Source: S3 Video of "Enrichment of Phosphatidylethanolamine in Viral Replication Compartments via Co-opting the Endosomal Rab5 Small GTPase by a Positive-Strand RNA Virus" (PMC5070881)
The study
The authors work with tombusviruses, positive-strand RNA viruses that replicate on cell membranes, in yeast and in the plant Nicotiana benthamiana. They ask whether and how the small GTPase Rab5, an early endosome protein, and membrane lipids matter for the viral replication compartment. Carnation Italian ringspot virus (CIRV) replicates on the outer membrane of mitochondria.

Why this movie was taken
To view endosomes, actin and the viral protein together in living N. benthamiana leaf cells. The plants are transgenic for GFP-mTalin (green, binds actin filaments) and also express RFP-AtRab5B (red, Arabidopsis Rab5, endosome marker) and CIRV p36-BFP (blue, viral replication protein, marks the replication compartment). Confocal microscopy. Four panels show the same field: top left, red and blue merged; top right, red; bottom left, all three channels; bottom right, blue. Red and blue overlap looks magenta. The printed clock runs from about 1 min 50 s to 9 min 57 s, about 4.8 s per frame if evenly spaced. Scale bar 20 µm.

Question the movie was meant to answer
Where are the Rab5B-marked structures relative to actin filaments and the p36-marked compartment, and how, if at all, do their positions change over time?

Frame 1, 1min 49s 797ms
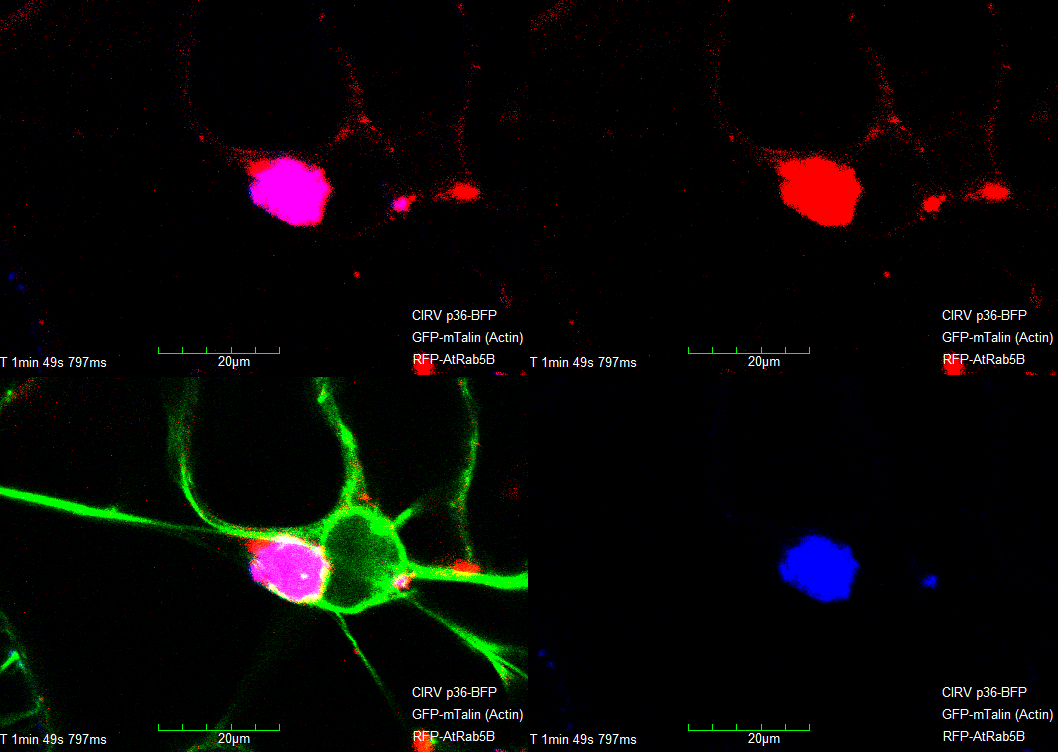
This is a living leaf cell, probably epidermal, in which a tombusvirus replication protein has gathered host membranes beside what is probably the nucleus. Bundled actin labelled by GFP-mTalin forms a basket around that round body, about 14 µm across, and radiates outward in cables that probably run through cytoplasmic strands crossing the dark vacuole. In plant cells, myosins carry organelles along such cables and drive streaming. Rab5B serves here as the endosome marker; conventional plant Rab5s such as ARA7 are also found on multivesicular endosomes (PMC3871812), so these membranes need not all be early endosomes. CIRV p36 targets the mitochondrial outer membrane (PMC2573885), so the two markers would not be expected to share a compartment. The experiment asks whether Rab5B-bearing membranes reach the p36 site, and whether they do so along actin.

Much of that recruitment has already happened. p36 and Rab5B coincide in one mass about 13 µm wide, pressed against the nucleus and bordered by actin, and in a small body on the nucleus's opposite side. Rab5B without obvious p36 forms a cap on the large mass, an elongated cluster beside an actin cable, and scattered puncta along the strands; these could be endosomes still outside the compartment. Saturated signal hides the compartment's internal structure, and a single frame cannot show whether anything is moving toward it.

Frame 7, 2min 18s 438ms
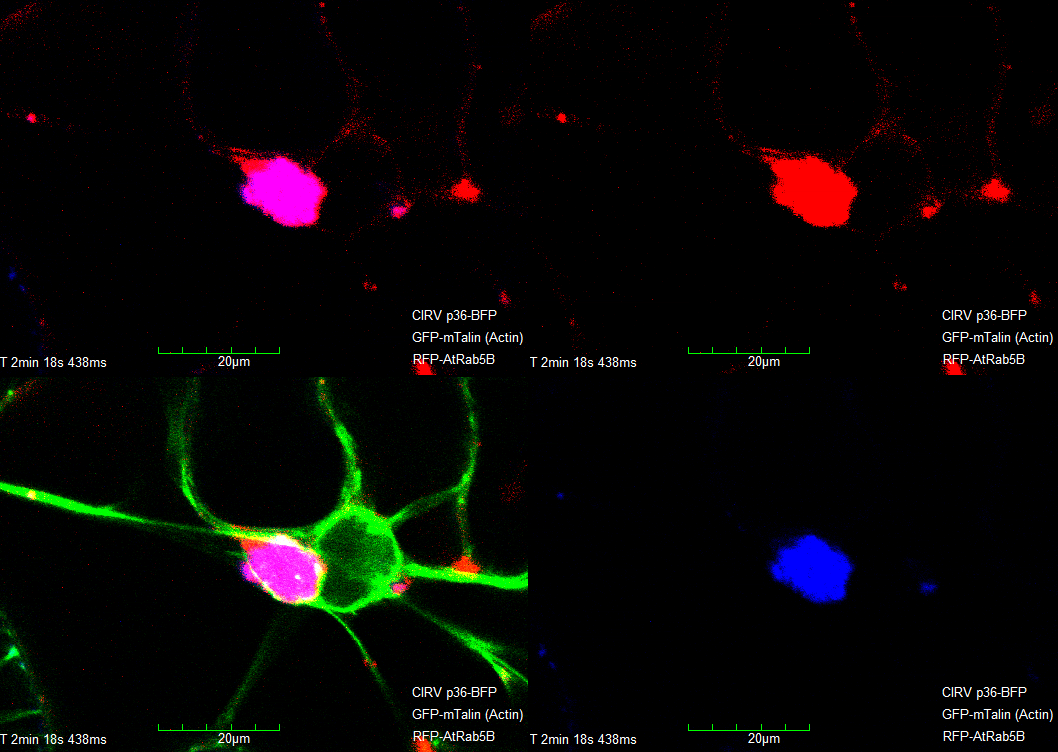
The cell is streaming Rab5B membranes along its actin cables, in both directions, while the large p36 compartment stays put. A new punctum carrying both Rab5B and p36 has entered on the long cable on the compartment's side of the nucleus, advancing about 5 µm toward it in one roughly 5 s step. That speed, about 1 µm/s, and its position on actin fit myosin-driven transport. The paired signals suggest small p36-bearing membranes can already carry Rab5B before reaching the main mass, though arrival has not been seen. On the thin strand below the nucleus, Rab5B puncta without obvious p36 move outward, so traffic is not simply inward.

The main mass shifts only about 1 µm, and the small p36 body and the Rab5B cluster on the cable stay near their places, probably tethered or too bulky to stream. A short actin stub on the basket now extends to a neighbouring cable, through remodelling or drift into focus.

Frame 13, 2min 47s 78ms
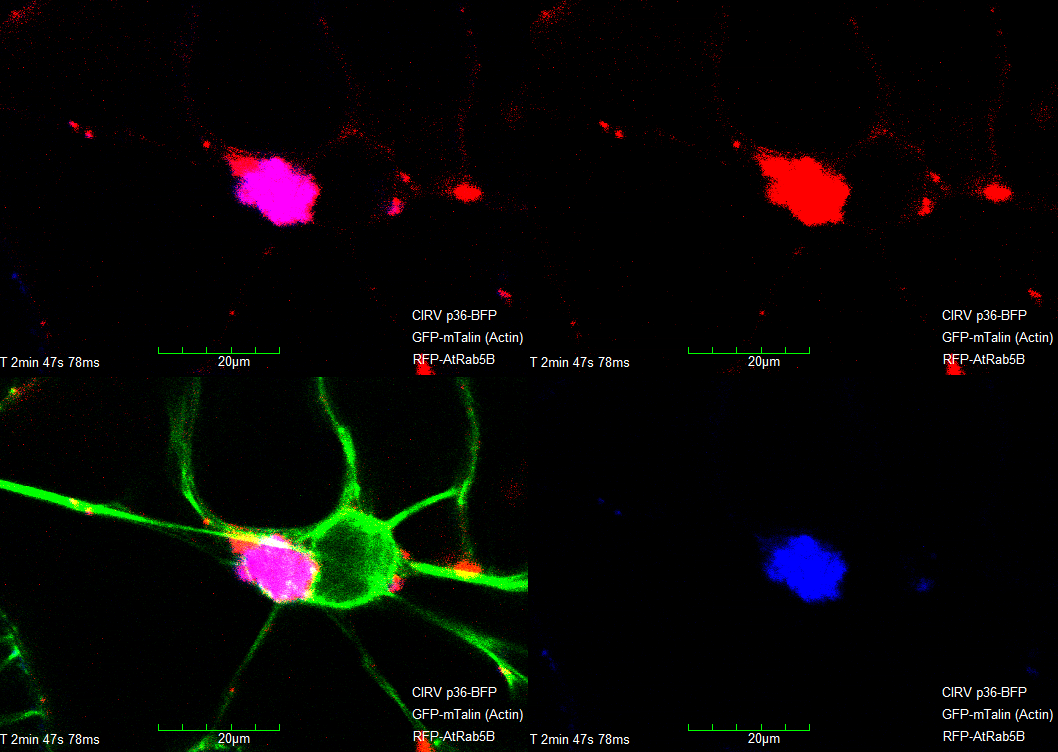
The cell moves these small membranes in a stop-and-go way, which fits myosin-driven transport with pauses. On the long actin cable, the punctum carrying Rab5B and p36 advances another 5 µm in one step, then slows to about 0.2 µm/s, still more than 20 µm short of the main mass. A second punctum appears behind it and catches up, covering about 10 µm in 5 s. The two nearly touch, then sit about 3 µm apart, each with faint p36. They may share a track or a holding site, but they have not visibly fused.

Closer in, a Rab5B punctum without obvious p36 now lies on the curved actin cable a few micrometres from the Rab5B cap. Across the nucleus, another appears beside the small p36 body after one was seen on the adjoining cable, possibly the same punctum. Delivery would explain both positions, but neither is seen merging. The main compartment creeps about 1 µm away from its starting side, and the nucleus moves the same way, so together they behave as a slowly sliding hub within much faster traffic.

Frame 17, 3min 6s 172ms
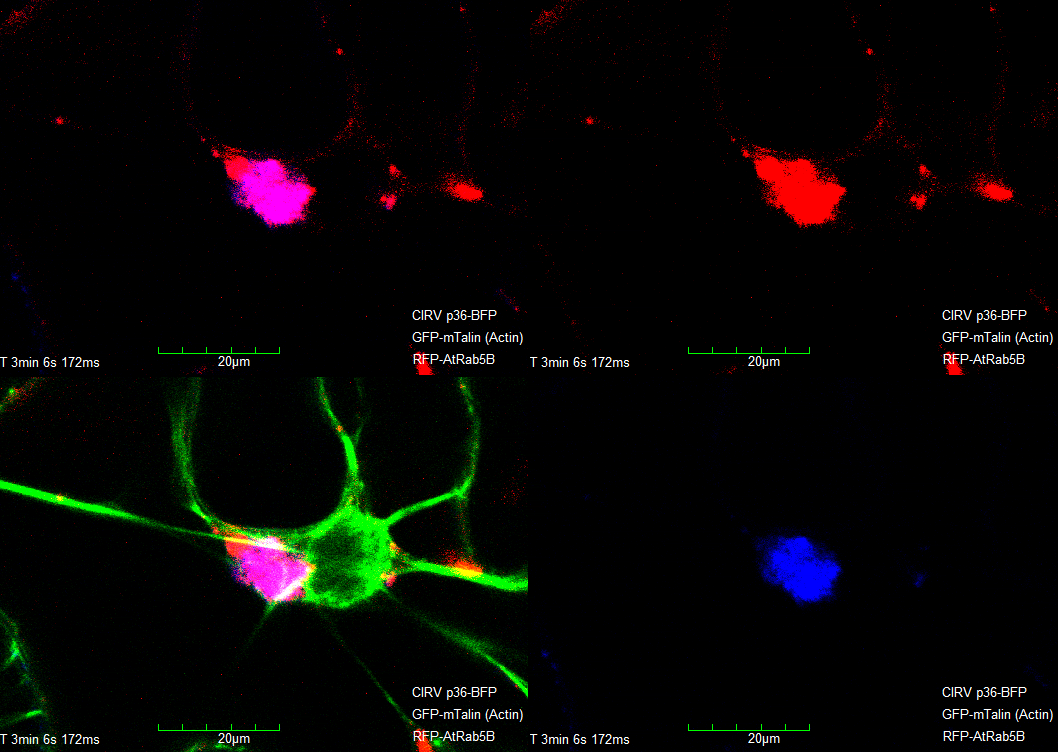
The cell may now be delivering small membranes to the Rab5B-rich edge of the replication compartment, while its traffic continues in both directions. A Rab5B punctum without obvious p36 waits for about 10 s on the curved actin cable, a few micrometres from the cap. On the long cable, the two puncta carrying Rab5B and faint p36 part company: one slips back about 2 µm and stalls, while the other is replaced by a punctum about 12 µm closer in, which would mean a run of about 2.5 µm/s, within the range measured for myosin-driven membranes in this plant (PMC4591342). In the next 5 s, bright Rab5B bodies lie at the cap, and one left there carries faint p36. The waiting punctum, the fast one or both may have arrived; the 5 s gaps leave identities open, and fusion is not shown.

A different Rab5B punctum stops for about 15 s on the cable above the nucleus, where an actin branch comes to join it. Actin also brightens across the compartment's nuclear side as the strand below fades, probably through bundle rearrangement or a shift in focus. The compartment slides about another 1 µm together with the nucleus, so it is held beside the nucleus rather than fixed in the cell.

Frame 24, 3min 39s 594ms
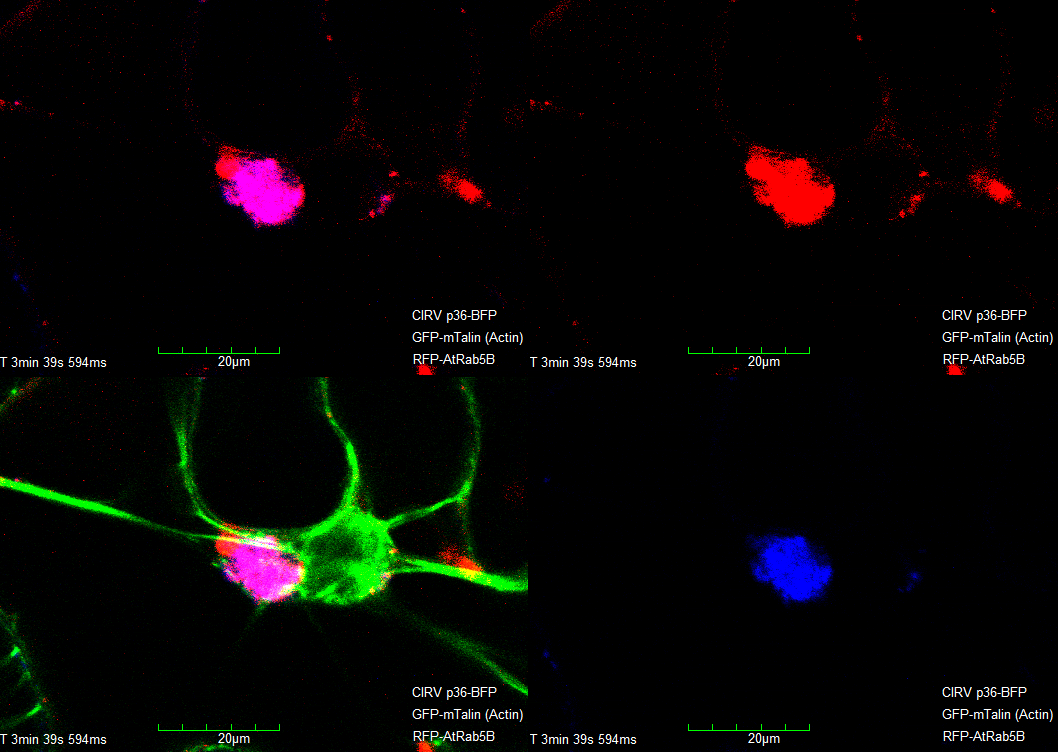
The cell keeps reshaping the smaller membranes around the replication compartment. Across the nucleus, the small body carrying Rab5B and p36 loosens within about 10 s into a cluster of small bodies: some carry both markers, while a neighbouring punctum has Rab5B without obvious p36. This suggests it was several clustered membranes rather than one organelle, although tilting through the focal plane could also separate them.

At the main mass, the Rab5B tail shortens and the cap becomes a rounder lobe, still without obvious p36. The membrane may have gathered there, but mixing with the p36 region is not shown.

The cell also reverses traffic in mid-run. The punctum paused above the nucleus moves inward nearly 3 µm in 10 s, then turns and travels about 5 µm back out along the same cable. On the long cable, the stalled punctum appears to retreat several micrometres, and two now lie farther out, one with clear p36 and one without. Turning on a single cable suggests mixed filament polarity, competing motors or backflow. The actin band on the compartment's nuclear side fades while the compartment and nucleus keep sliding slowly together, so that band is probably not its sole anchor.

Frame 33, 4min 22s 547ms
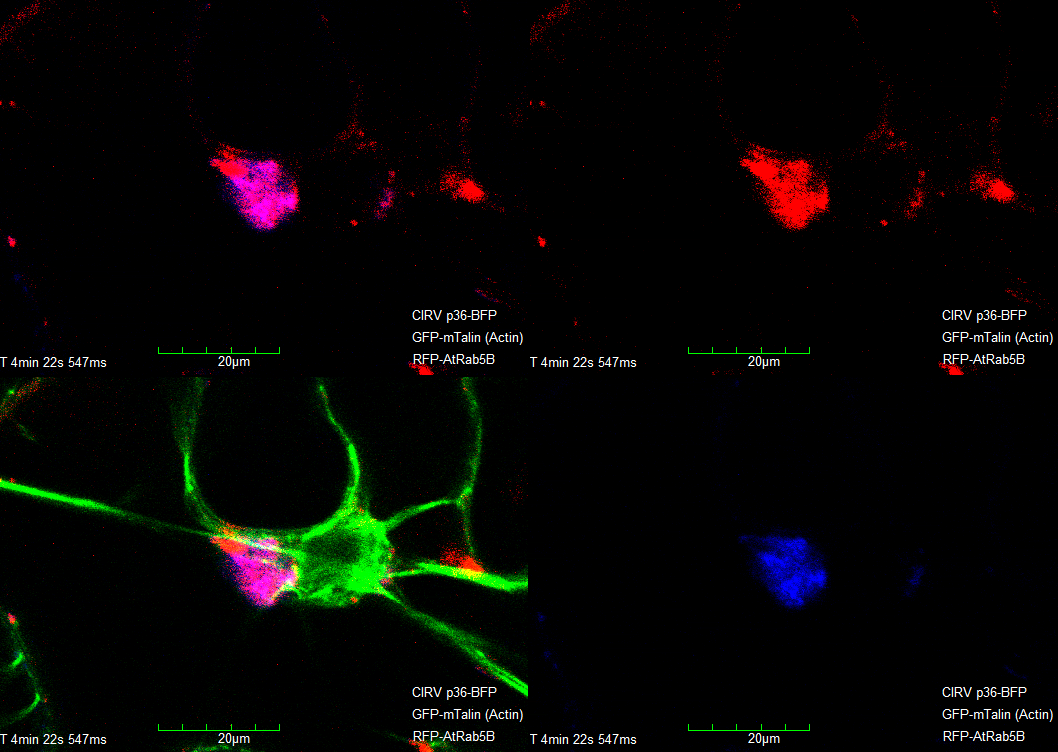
The cell brings a small membrane to the cap of the replication compartment along the long actin cable. Between about 3:58 and 4:08, a punctum carrying Rab5B and faint p36 appears to cover roughly 15 µm in two steps, at about 1–2 µm/s, and reaches the tip of the Rab5B-rich lobe. In the next frame it is no longer separate and the lobe is drawn out by about 1 µm toward the cable. Docking of this membrane would explain the new tip, though stretching by the cable or focus change could contribute, and fusion is not shown.

The dense mass beside the nucleus now looks looser and tapered. Rab5B and p36 both become grainier there while still overlapping, and actin threads show more clearly across its edge. Because the small body across the nucleus also dims as the strand below the nucleus sharpens, a slight focus shift is likelier than disassembly.

On the strand below the nucleus, small membranes with Rab5B and faint p36 appear and linger for about 20 s with little net movement, much like another punctum near the cell's edge. A Rab5B punctum without obvious p36 lies at the nucleus's lower border. Actin-associated membranes can therefore pause as well as stream.

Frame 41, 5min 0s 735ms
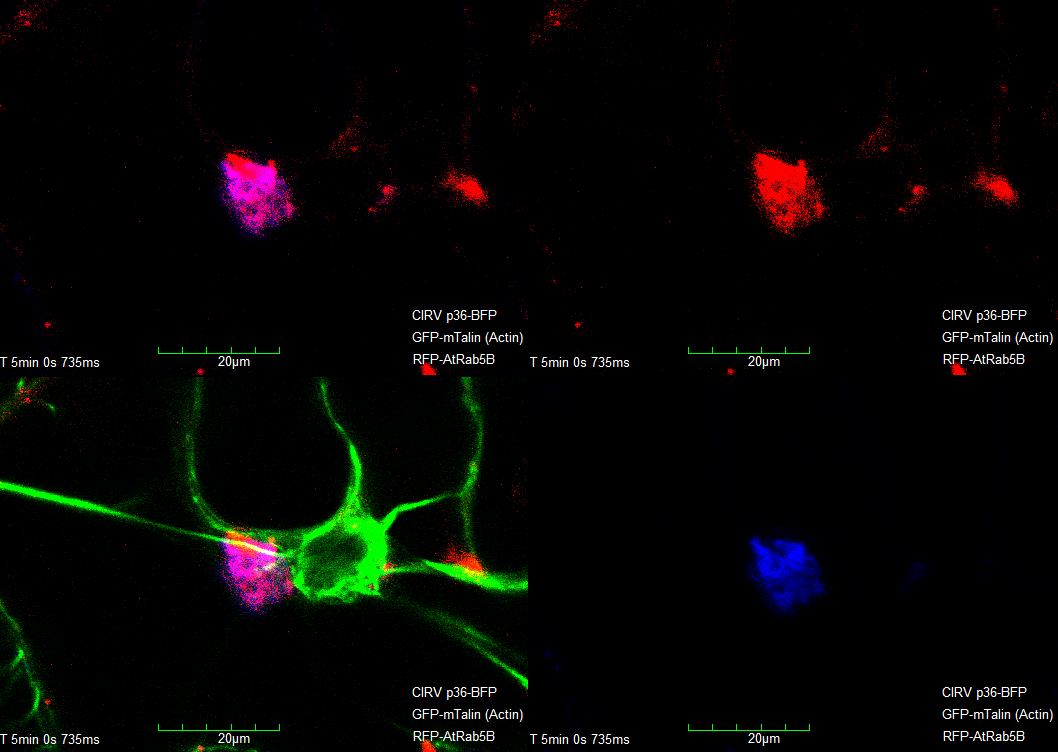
The cell is rearranging actin around the replication compartment, which otherwise holds its position. The end of the long cable becomes a bright bar across the compartment's upper part, and the Rab5B-rich cap draws back by about 2 µm until it lies as a band along that bar. Actin bundling or membrane being pulled along the cable could produce this alignment. However, the actin basket now shows a clearer hollow centre while the strand below the nucleus fades, so a focus shift probably contributes.

The actin spot at the compartment's lower nuclear edge fades without releasing the mass, again suggesting several attachments. p36 and Rab5B remain overlapping but patchy, consistent with packed membranes rather than one uniform body.

Across the nucleus, the small cluster condenses into a Rab5B punctum with faint p36 and a weaker neighbour. Membranes on the lower strand brighten briefly, then disappear within about 10 s, and a long-stationary punctum near the cell edge is also lost. Their departures are not traced to the compartment, so no new delivery is shown.

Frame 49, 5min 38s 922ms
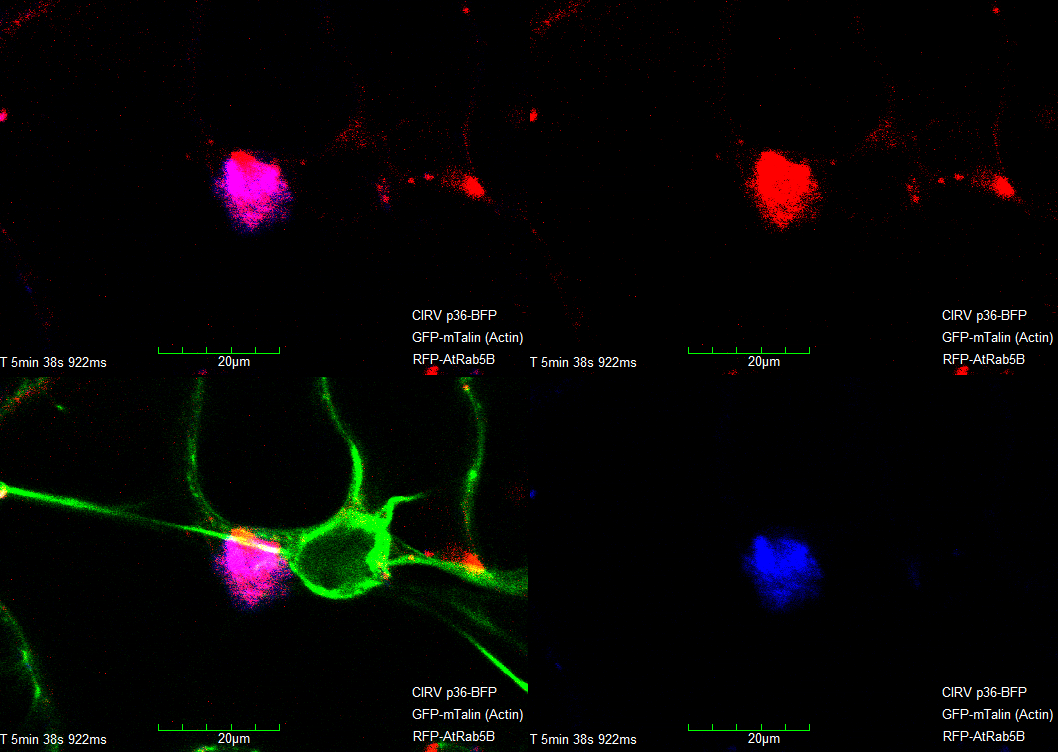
The cell detaches one actin link while its small membranes regroup along another. The branch that had bridged the nuclear basket to the neighbouring cable loses its far end within about 20 s, leaving a curved stub, through severing, depolymerization or the tip leaving focus. Below it, Rab5B puncta now line the cable between the Rab5B cluster and the small p36-bearing body. Some lack obvious p36, but one that stays near the cluster for roughly 25 s carries faint p36. These may be membranes shed from either body or paused between them; their direction is not resolved.

On the long cable, a membrane carrying both Rab5B and clear p36 brightens about 36 µm from the compartment, again showing both markers on actin well away from the main mass. That mass becomes dense again without a visible arrival while staying beside the nucleus, which supports focus change rather than disassembly as the reason for its earlier looseness. The Rab5B cap still borders the persistent actin bar.

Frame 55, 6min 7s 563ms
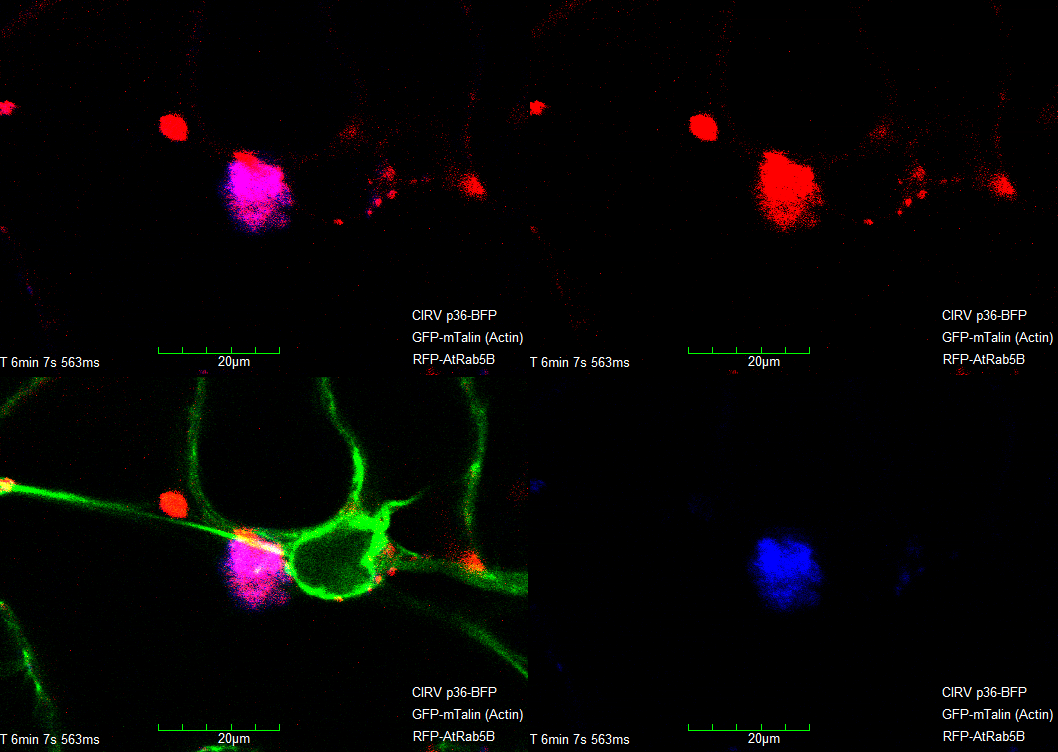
The cell brings a large Rab5B-channel body toward the replication compartment, in fits and starts. The body, about 4.5 µm across, first appears faintly, sharpens, slips back about 4 µm, then advances some 14 µm in one step. At about 3 µm/s, that run matches the fastest myosin-driven membranes measured in this plant (PMC4591342). Thin actin threads beside the body suggest a fine track, now bringing it near the long cable, though it remains about 8 µm from the Rab5B cap. It is far larger than a typical endosome. Its bulk has almost no p36, but when it first sharpens a small p36 spot sits at one end, so a p36-bearing membrane may be riding on it. It could be clustered endosomes or an autofluorescent plastid, since it is also weakly filled in the GFP channel, so it is not clear evidence of Rab5B delivery.

Across the nucleus, the small cluster opens again into several bodies along the actin basket, with Rab5B and patchy p36, supporting a loose group of membranes. A Rab5B punctum pauses about 10 s at the nucleus's lower edge. The p36-bearing membrane far out on the long cable barely moves, and none of these is seen joining the main mass.

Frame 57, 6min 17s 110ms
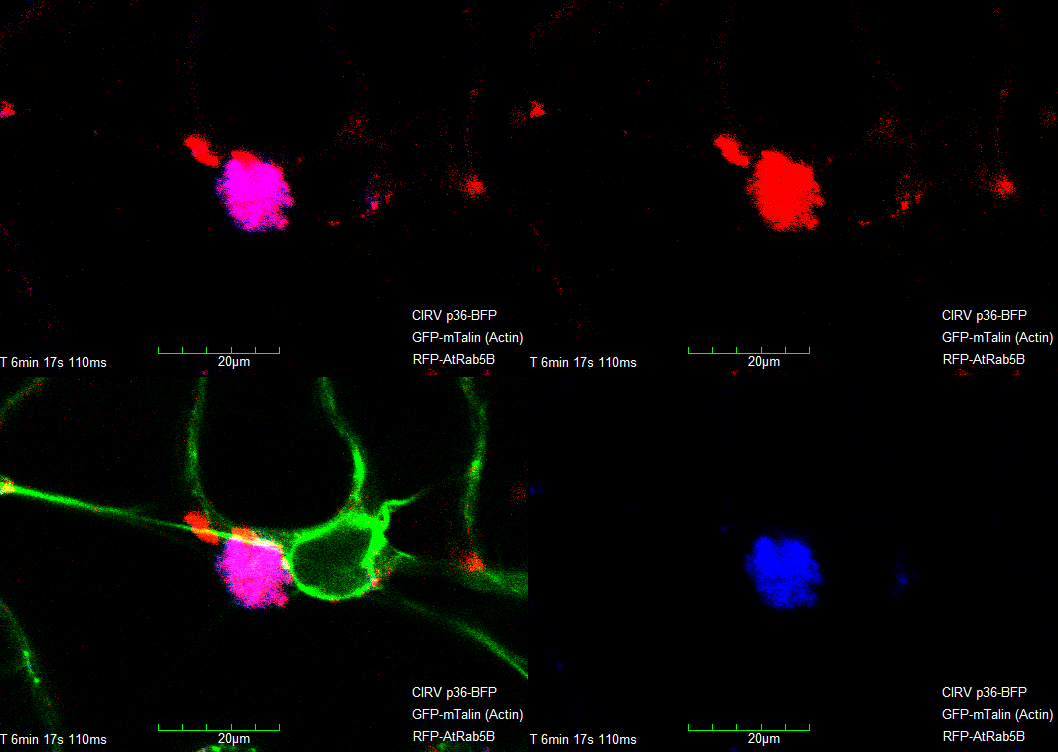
The cell brings the large Rab5B-channel body almost to the replication compartment and appears to brake it there. The body advances about 4 µm in the first 5 s, then its centre moves only about 2 µm in the next 5 s as it stretches from roughly 4.5 to 7 µm long, with a slight waist. It now crosses the long actin cable where another cable curves in, its leading end about 2 µm from the Rab5B cap. Uneven pull at this junction could deform one body, or two clustered membranes could be separating; a rigid disc simply turning edge-on would not lengthen this much. A deformable plastid remains possible. A small p36 spot is seen on its trailing side in both steps, while the rest of the body has almost no p36, so a small p36-bearing membrane probably travels with it. No contact or fusion is seen.

The p36 mass fills in before any arrival, so focus change is likelier than delivery. Across the nucleus, several Rab5B puncta dim, leaving one clear spot with both markers; the punctum far out on the long cable stays paused.

